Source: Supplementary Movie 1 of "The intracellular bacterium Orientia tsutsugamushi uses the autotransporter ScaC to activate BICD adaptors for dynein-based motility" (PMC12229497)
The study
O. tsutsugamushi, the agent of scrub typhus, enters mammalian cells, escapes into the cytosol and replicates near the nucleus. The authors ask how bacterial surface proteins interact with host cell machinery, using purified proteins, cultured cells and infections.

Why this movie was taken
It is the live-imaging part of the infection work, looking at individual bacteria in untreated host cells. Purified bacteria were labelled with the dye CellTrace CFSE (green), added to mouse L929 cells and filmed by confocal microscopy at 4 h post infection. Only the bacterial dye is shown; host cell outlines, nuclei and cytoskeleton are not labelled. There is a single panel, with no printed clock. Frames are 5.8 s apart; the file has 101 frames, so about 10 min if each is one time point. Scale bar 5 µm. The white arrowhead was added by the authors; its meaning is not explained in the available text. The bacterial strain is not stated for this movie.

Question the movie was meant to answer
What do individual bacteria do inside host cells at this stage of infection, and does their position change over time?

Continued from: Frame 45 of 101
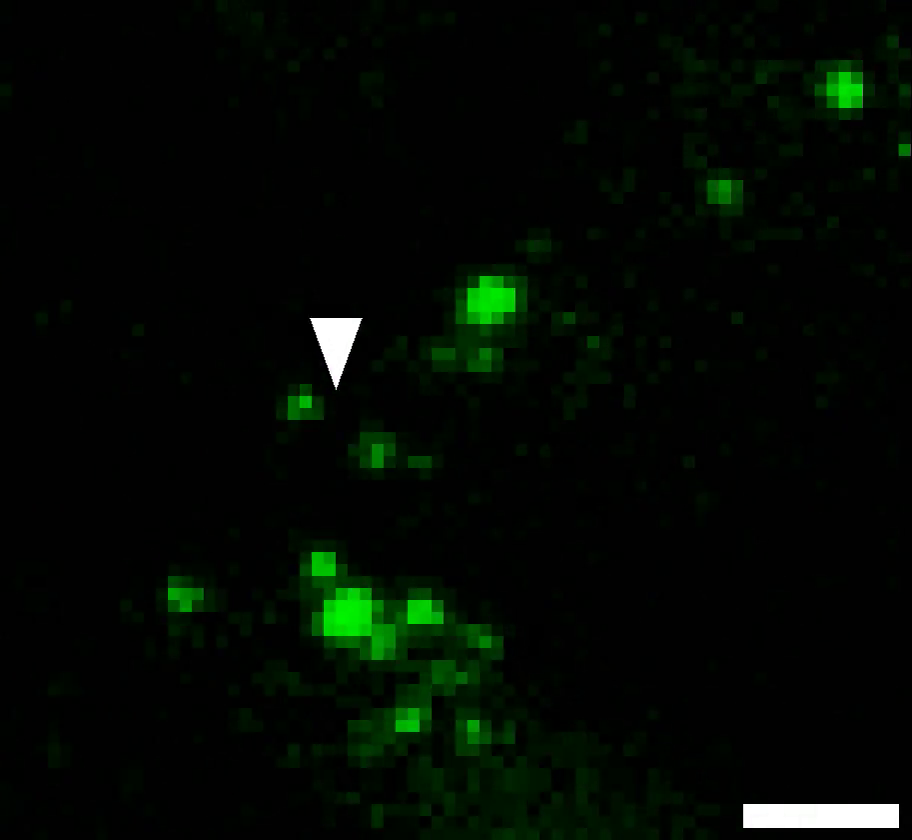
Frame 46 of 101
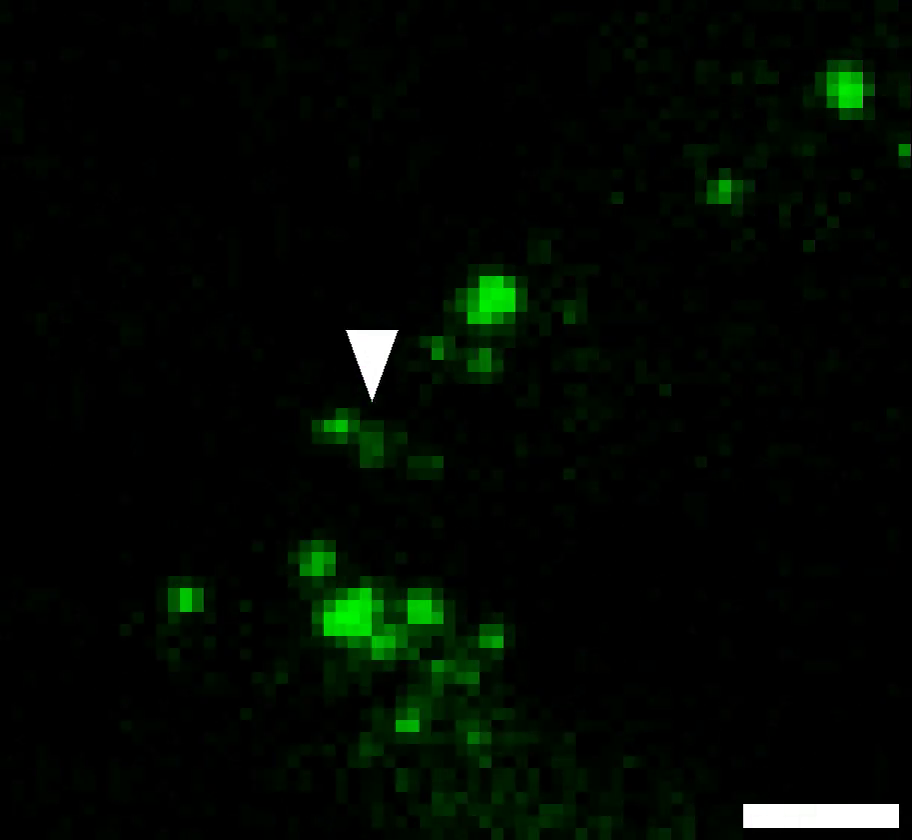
The arrowheaded bacterium extends its run with its fastest step so far, about 1.4 µm in 6 s, or at least 0.2 µm/s. That brings it to nearly 4 µm in about 29 s without an evident reversal, which favours motor-driven transport over jostling. The rate is below dynein's unloaded speed, as expected if the bacterium drags on the crowded cytoplasm or its pulls alternate with pauses.

It ends about 0.9 µm nearer the cluster, but heads mostly sideways, straight toward the intermediate bacterium, closing the gap from nearly 3 to about 1.3 µm. Both may lie along one microtubule, though that is a guess. The small faint body that has long sat beside the intermediate one waits about 2 µm further ahead. The intermediate bacterium dims and barely shifts, so local flow carrying both is less likely.

The mover remains compact and bright while the intermediate body is broader and dimmer, which should help to tell them apart when they meet. The arrowhead already lies over the intermediate body, but it was about as far ahead of the mover 6 s earlier, over empty space, so its position does not signal a swap. The central bacterium and brightest cluster member stay put.

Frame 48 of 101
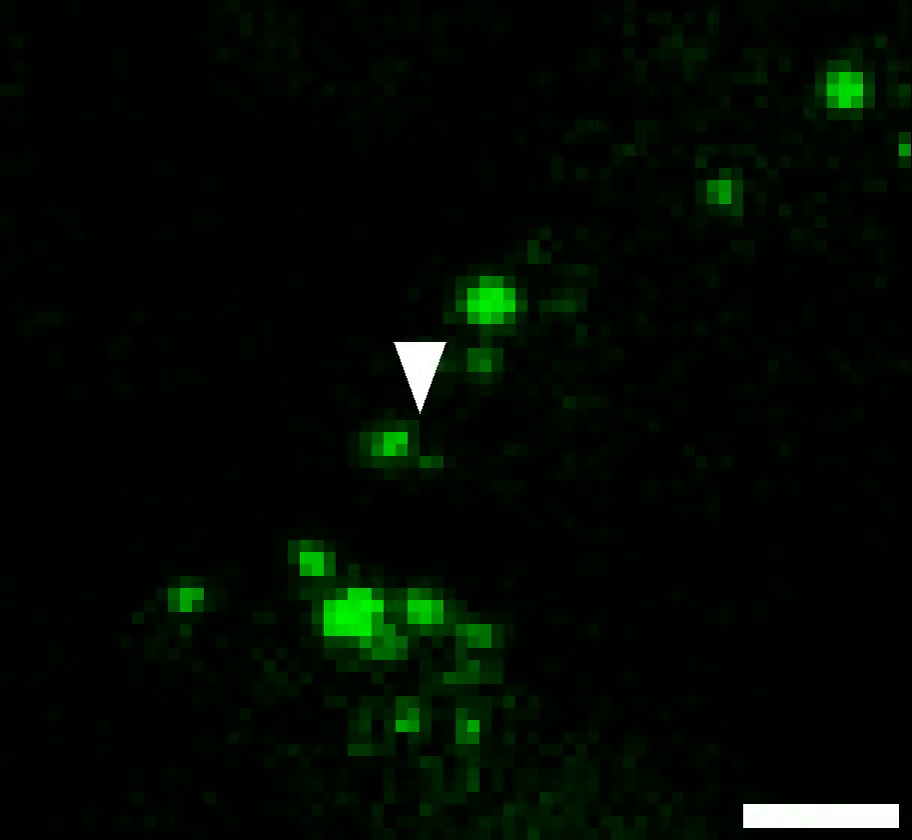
The arrowheaded bacterium appears to continue its run, crossing the intermediate bacterium. It covers about 1.3 µm in the first 6 s, matching its previous step at 0.2 µm/s or more, then about 0.7 µm in the next. If its identity holds, it has gone nearly 6 µm in 41 s without a clear reversal. Such persistence is hard to get from jostling and favours motor pulling along a track, with the slowing perhaps a pause or drag as the two bodies meet.

Their signals merge first; then the bright, compact mover lies toward the leading side of the intermediate bacterium's broader, dimmer signal, which has hardly moved. The mover is therefore probably sliding over or past a nearly stationary neighbour, although while they overlap a swap cannot be excluded. The faint spot just ahead is a third body, the small one that sat there before they met and has not shifted, so the mover is now heading into it too.

The path is mostly sideways, only about 0.3 µm nearer the cluster, so my equation of this run with dynein-driven travel toward a perinuclear cluster is weaker; kinesin, or a nucleus elsewhere, remains possible. The central bacterium and the brightest cluster member stay put, excluding cell drift.

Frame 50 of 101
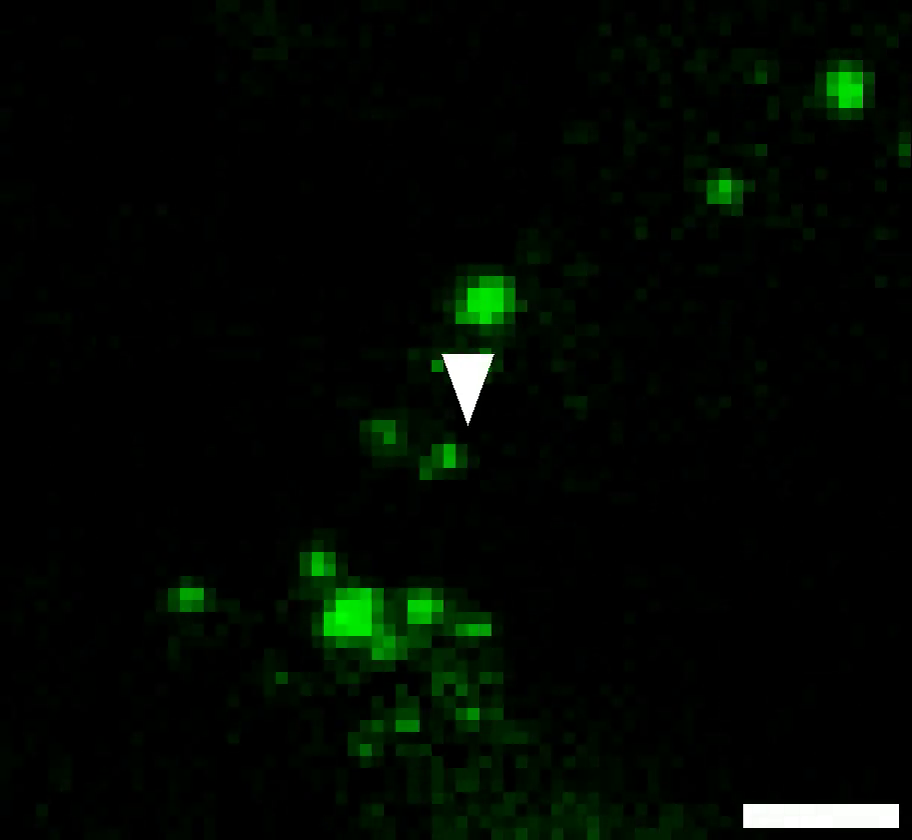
The arrowheaded bacterium now pulls clear of the intermediate one and seems to keep travelling. The leading compact body, which the arrowhead follows, moves about 0.8 µm in the first 6 s and 0.9 µm in the next, or about 0.15 µm/s. If its identity holds, it has gone just over 7 µm in about 52 s, strengthening the case for motor pulling along a track. Meeting another bacterium slowed it at most briefly.

The body left behind, roughly 2 µm away, has the broad, dim look and nearly the place of the intermediate bacterium before they met, so the mover most likely passed it rather than swapping roles, and local flow is not carrying both. The mover overlaps the small third body in the first step and then stands ahead of it, with that body a shoulder on its trailing side. It has thus crossed two nearly stationary neighbours, as cargo on its own track or in a different plane could; proof of identity would need separate labels.

The mover still heads mostly sideways and gets no closer to the cluster's brightest member, so these steps do not show transport toward the cluster. The central bacterium and the brightest cluster member barely move.

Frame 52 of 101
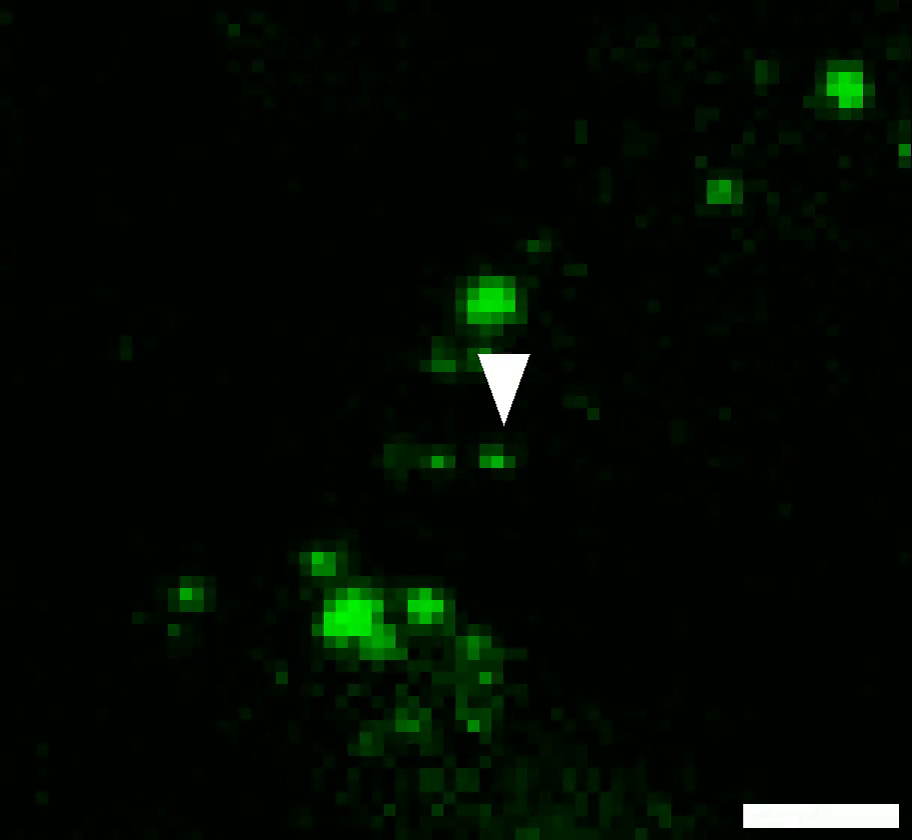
The arrowheaded bacterium keeps travelling, but this leg takes it away from the cluster. It covers about 0.75 µm in each of two 6 s intervals, holding near 0.13 µm/s and much the same heading. If its identity holds, it has now gone over 8 µm in about 64 s, which jostling or one release from a tether would hardly produce. Because the distance to the cluster's brightest member grows by about 0.8 µm, the cluster is probably not its destination. That leaves dynein heading for a nucleus elsewhere, or kinesin.

The small third body, the shoulder on its trailing side, now stands apart as a separate spot. It follows by about 0.5 µm, then stops while the leader goes on, as if briefly dragged and released, though this may only be jostling as the two part. The dim intermediate bacterium shifts about 0.7–0.8 µm, late, into line behind them; a shared track is possible but unproven. Other bacteria barely move.

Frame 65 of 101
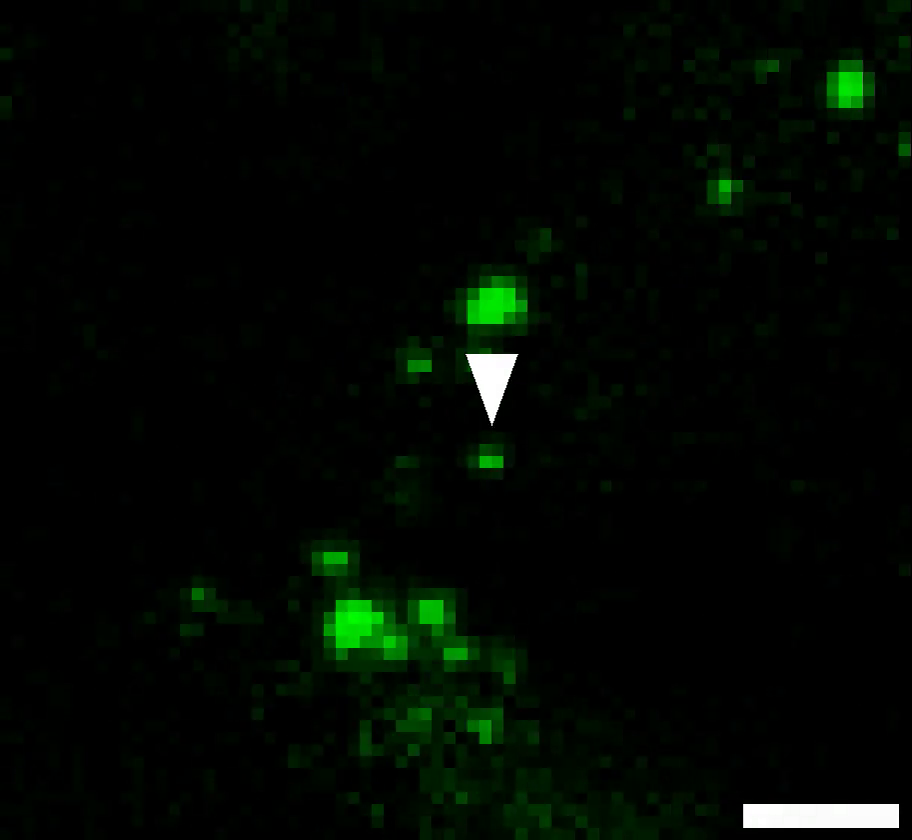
The arrowheaded bacterium's run has ended, and it is now parked. It creeps about 0.4 µm further in the first 12 s, far slower than before, holds there, slips back about 0.6 µm over the next 29 s at most, then stays within a pixel or so for about 35 s. The small recoil followed by a hold suggests the pulling motors let go or stalled, with the bacterium then held by a tether, opposing motors or crowded cytoplasm. No labelled body blocks its way, but an unlabelled organelle or the end of a track could. Without a nuclear marker, arrival at a destination cannot be told from a pause.

The two bodies behind it fade to near background, probably leaving the focal plane, so a shared track remains untested. One faint companion of the central bacterium moves about 0.8 µm away from it, mostly over some 23 s, in the direction opposite to the earlier run. Brief, bacterium-specific movement thus continues while the brightest bacteria stay nearly fixed.

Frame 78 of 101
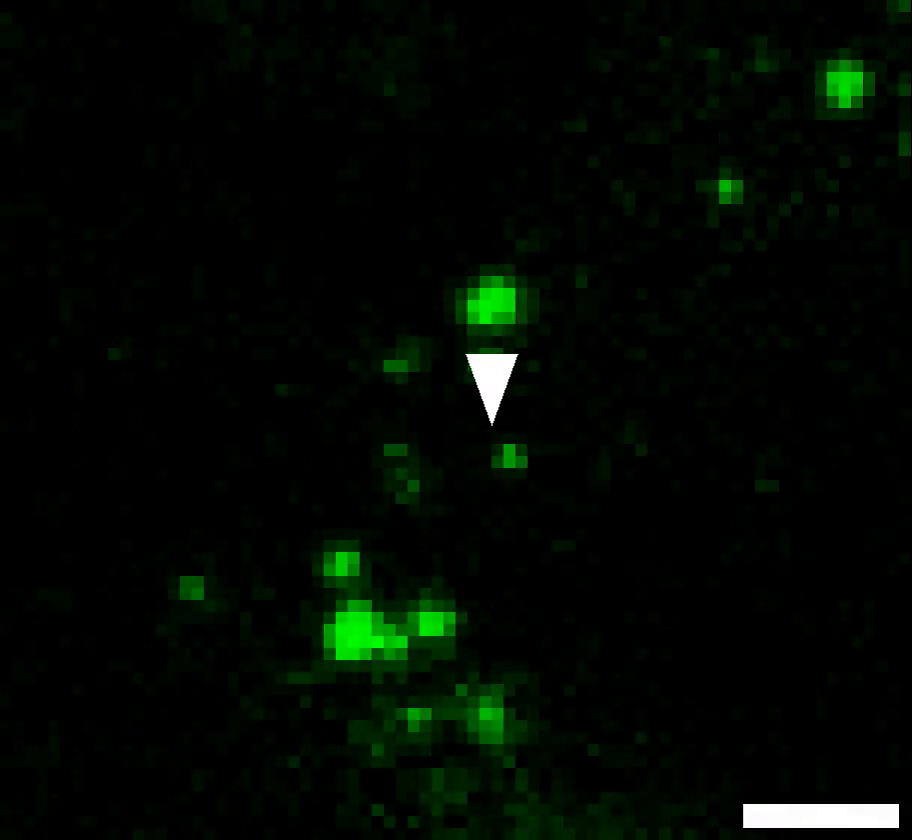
The arrowheaded bacterium stays parked for most of these 75 s, but makes one small step that suggests its transport machinery may not be fully disengaged. It wanders within about 0.4 µm for some 46 s, shifts roughly 0.4 µm over the next 12 s, then creeps slightly further, ending about 0.7 µm away. It heads away from the faint bodies behind it, as in the earlier run, and roughly recovers its previous recoil. A brief motor re-engagement would fit, but so would play in a tether or cytoplasmic jostling; no new run follows.

The faint bodies reappear intermittently in nearly the same places, supporting vertical wobble and showing that they did not follow the leader. A small cluster member leaves its place after about 35 s: over the next 40 s a spot appears progressively farther out, about 2 µm in all, and merges with an outer member, whose area brightens about as much as the old place dims. It probably moved outward rather than bleached, though it is blurred on the way. The brightest cluster member and a neighbour shift together by about 0.4 µm while the central bacterium stays still, perhaps minor local cytoplasmic movement. Transport thus appears episodic, interrupting long confinement.

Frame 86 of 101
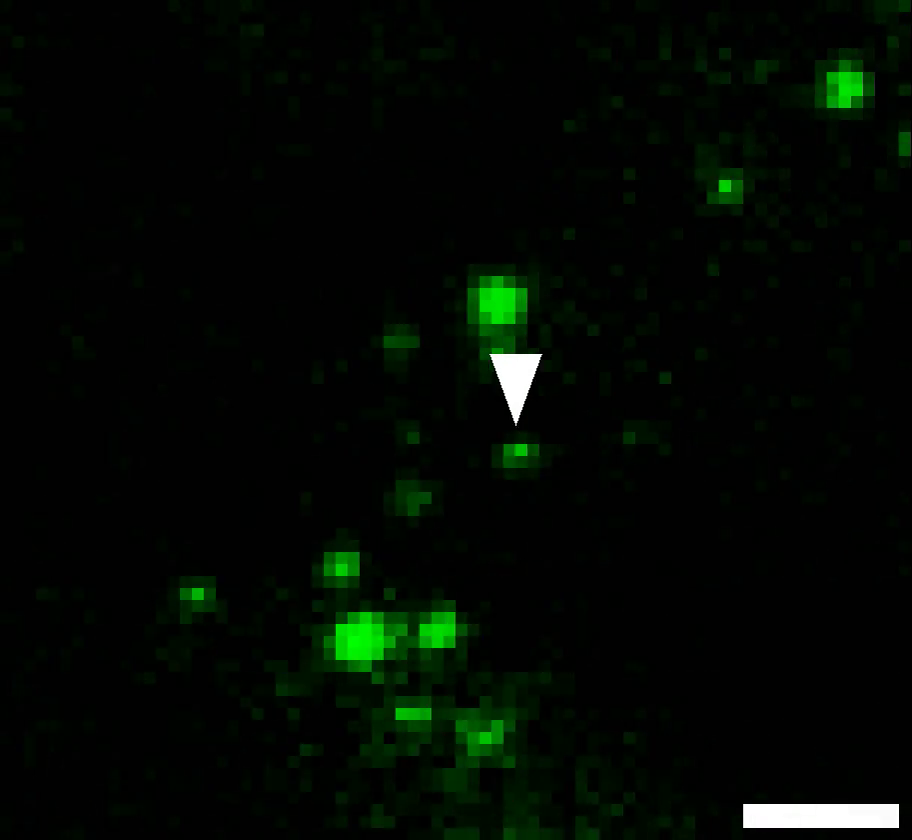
The arrowheaded bacterium stays parked, and its small step before frame 78 did not become a new run. Over these 46 s it shifts only about 0.3 µm, less than one image pixel. It has now stayed near the end of its run for over 2 min, too long for the brief gaps between motor pulls and more like a bacterium that has lost motor drive or is held by a tether or balanced motors.

Elsewhere, small local moves continue. The two faint bodies left behind by the run draw apart, from about 1.2 to 2 µm, mostly within 17 s, and then hold; each wanders alone, so they are probably not attached to each other, though their dimness limits precision. A companion of the central bacterium shifts about 0.7 µm away from the cluster, mostly early. The brightest cluster member, its neighbour and the isolated bacterium creep together by about 0.3 µm in the other direction, which strengthens the idea of slight regional cytoplasmic movement, since the central bacterium barely moves.

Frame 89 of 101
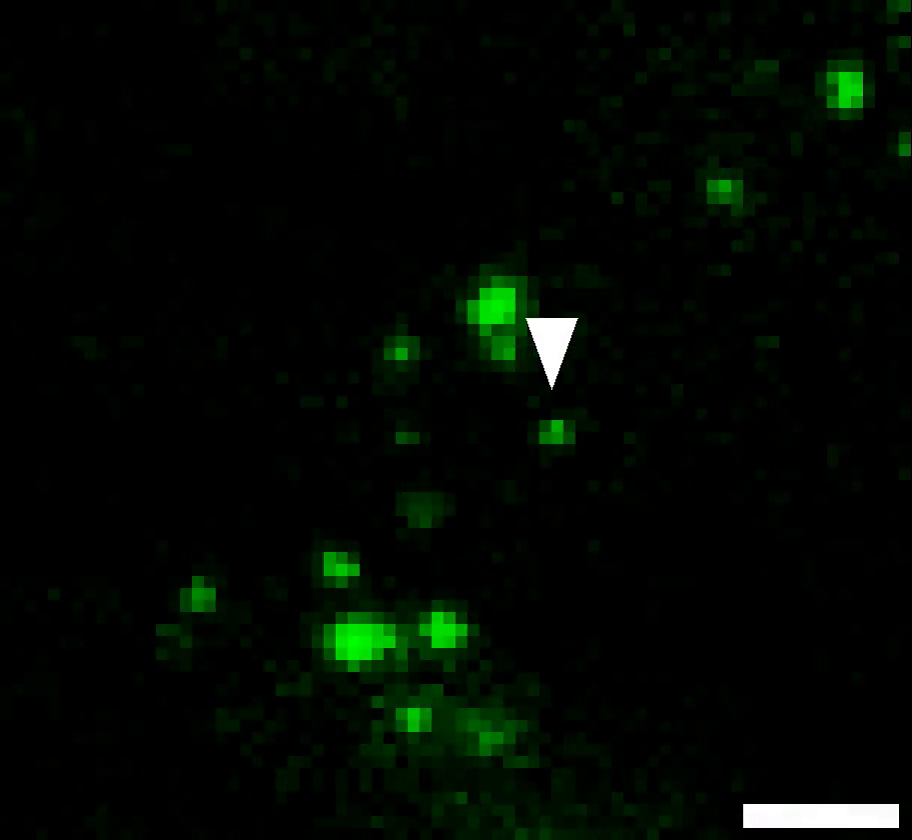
The arrowheaded bacterium is moving again after about 3 min parked, so its earlier stop now looks like a long pause rather than the end of transport. It barely shifts in the first 6 s, then moves about 0.5 µm and 0.8 µm in the next two intervals. The last step, about 0.14 µm/s, matches much of its earlier run, and it again heads away from the faint bodies left behind. Renewed motor pulling on the same or a nearby track fits best; release from a tether could explain two steps if they go no further. My frame 86 suggestion that it had lost motor drive is weakened: motors may have stayed attached but stalled, or re-engaged.

The move takes it about 1.3 µm farther from the cluster's brightest member, again arguing against the cluster as destination. The central bacterium and cluster hold nearly still, and one faint body shifts only about 0.4 µm, so cell drift is not responsible.

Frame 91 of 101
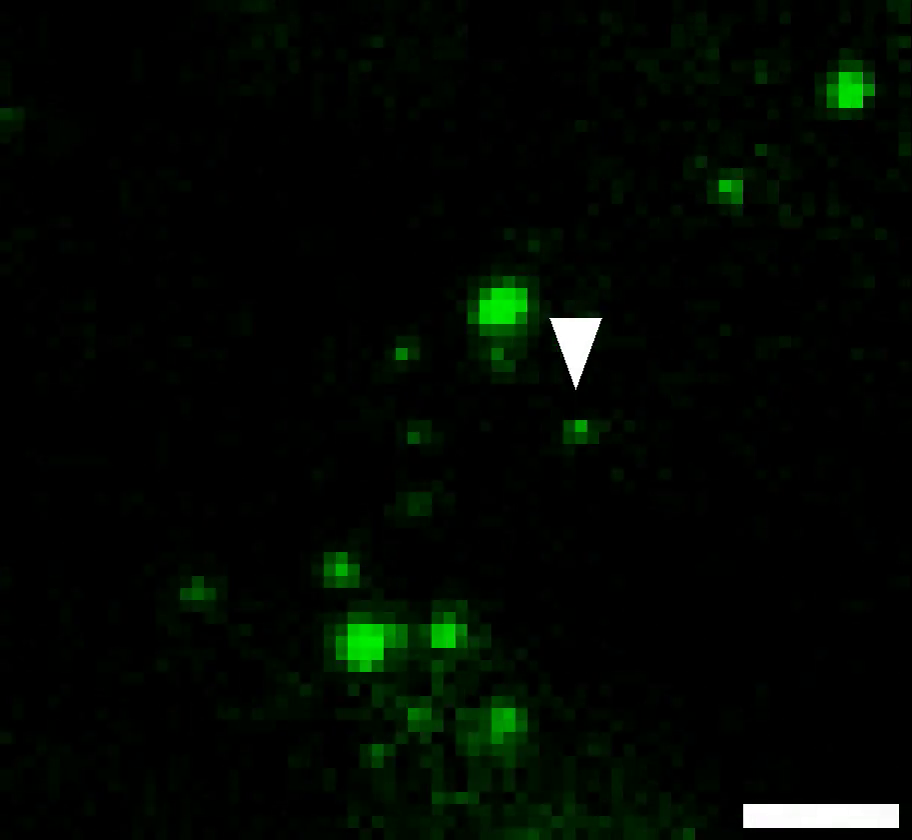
The arrowheaded bacterium keeps moving on the same heading, away from the faint bodies left behind, but its second run is already losing speed. It advances about 0.5 µm in the first 6 s and 0.3 µm in the next, so from 0.14 µm/s at frame 89 it falls to about 0.05 µm/s. Since frame 86 it has made four forward steps in a row, about 2 µm in all. That makes one release from a tether less likely and favours renewed motor pulling, now probably slowed by drag, fewer engaged motors or an opposing pull.

The central bacterium, the outermost one and the brightest cluster member shift together by only 0.1–0.2 µm the same way, so slight shared drift adds little to this motion. The bacterium dims somewhat, probably tilting or leaving focus, which could hide vertical travel. The faint bodies wander by about 0.3 µm in roughly opposite directions, so the surrounding cytoplasm is not simply carrying everything along.

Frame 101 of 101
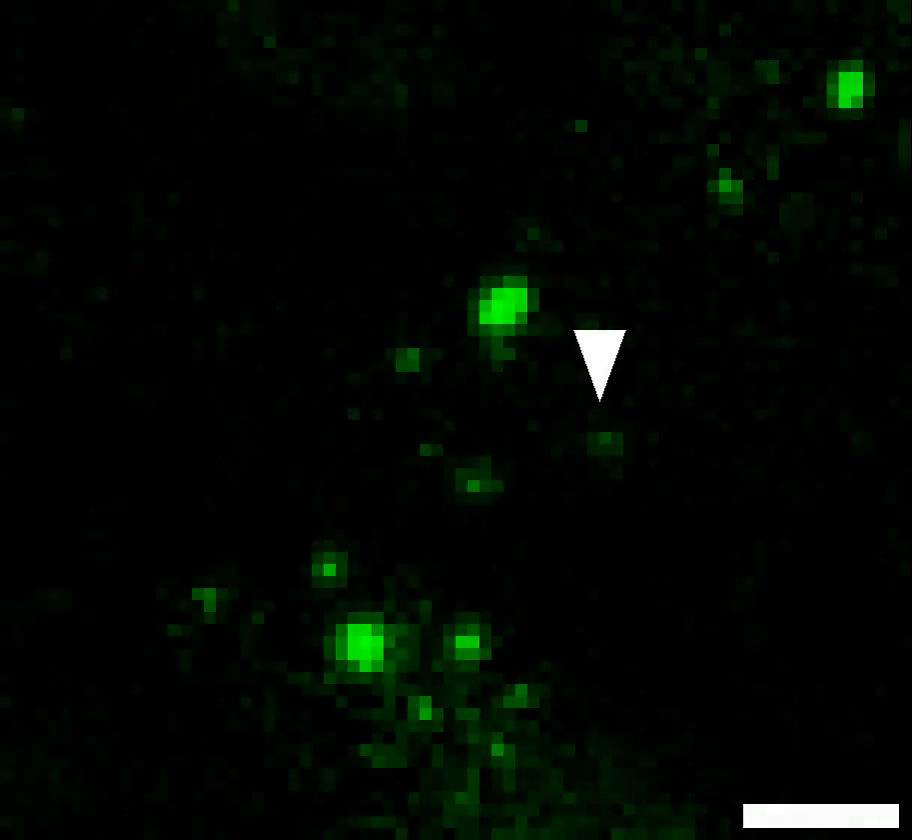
The arrowheaded bacterium's second run fades into a creep. It advances another 0.5 µm or so in the first 17 s, then only about 0.4 µm in the last 41 s, dimming until barely visible. It has probably tilted or left focus, so lateral stalling may partly be vertical travel.

Meanwhile, the two faint bodies converge and blur together over about 29 s, then separate. One stays near the merger point while the other ends nearly 2 µm away from it in the last 29 s, broadly along the leader's heading. My frame 78 conclusion that they did not follow the leader held only for that interval; a shared track is again possible, though their identities are uncertain. The isolated bacterium moves about 1.6 µm toward the cluster in 29 s, then back by about 1.3 µm, as opposing motors or an elastic tether could produce.

The central and brightest cluster bacteria stay put. At this stage, bacteria therefore mostly linger or move out and back, while one makes intermittent sustained runs that suggest motor transport; motor identity and destination remain untested here.

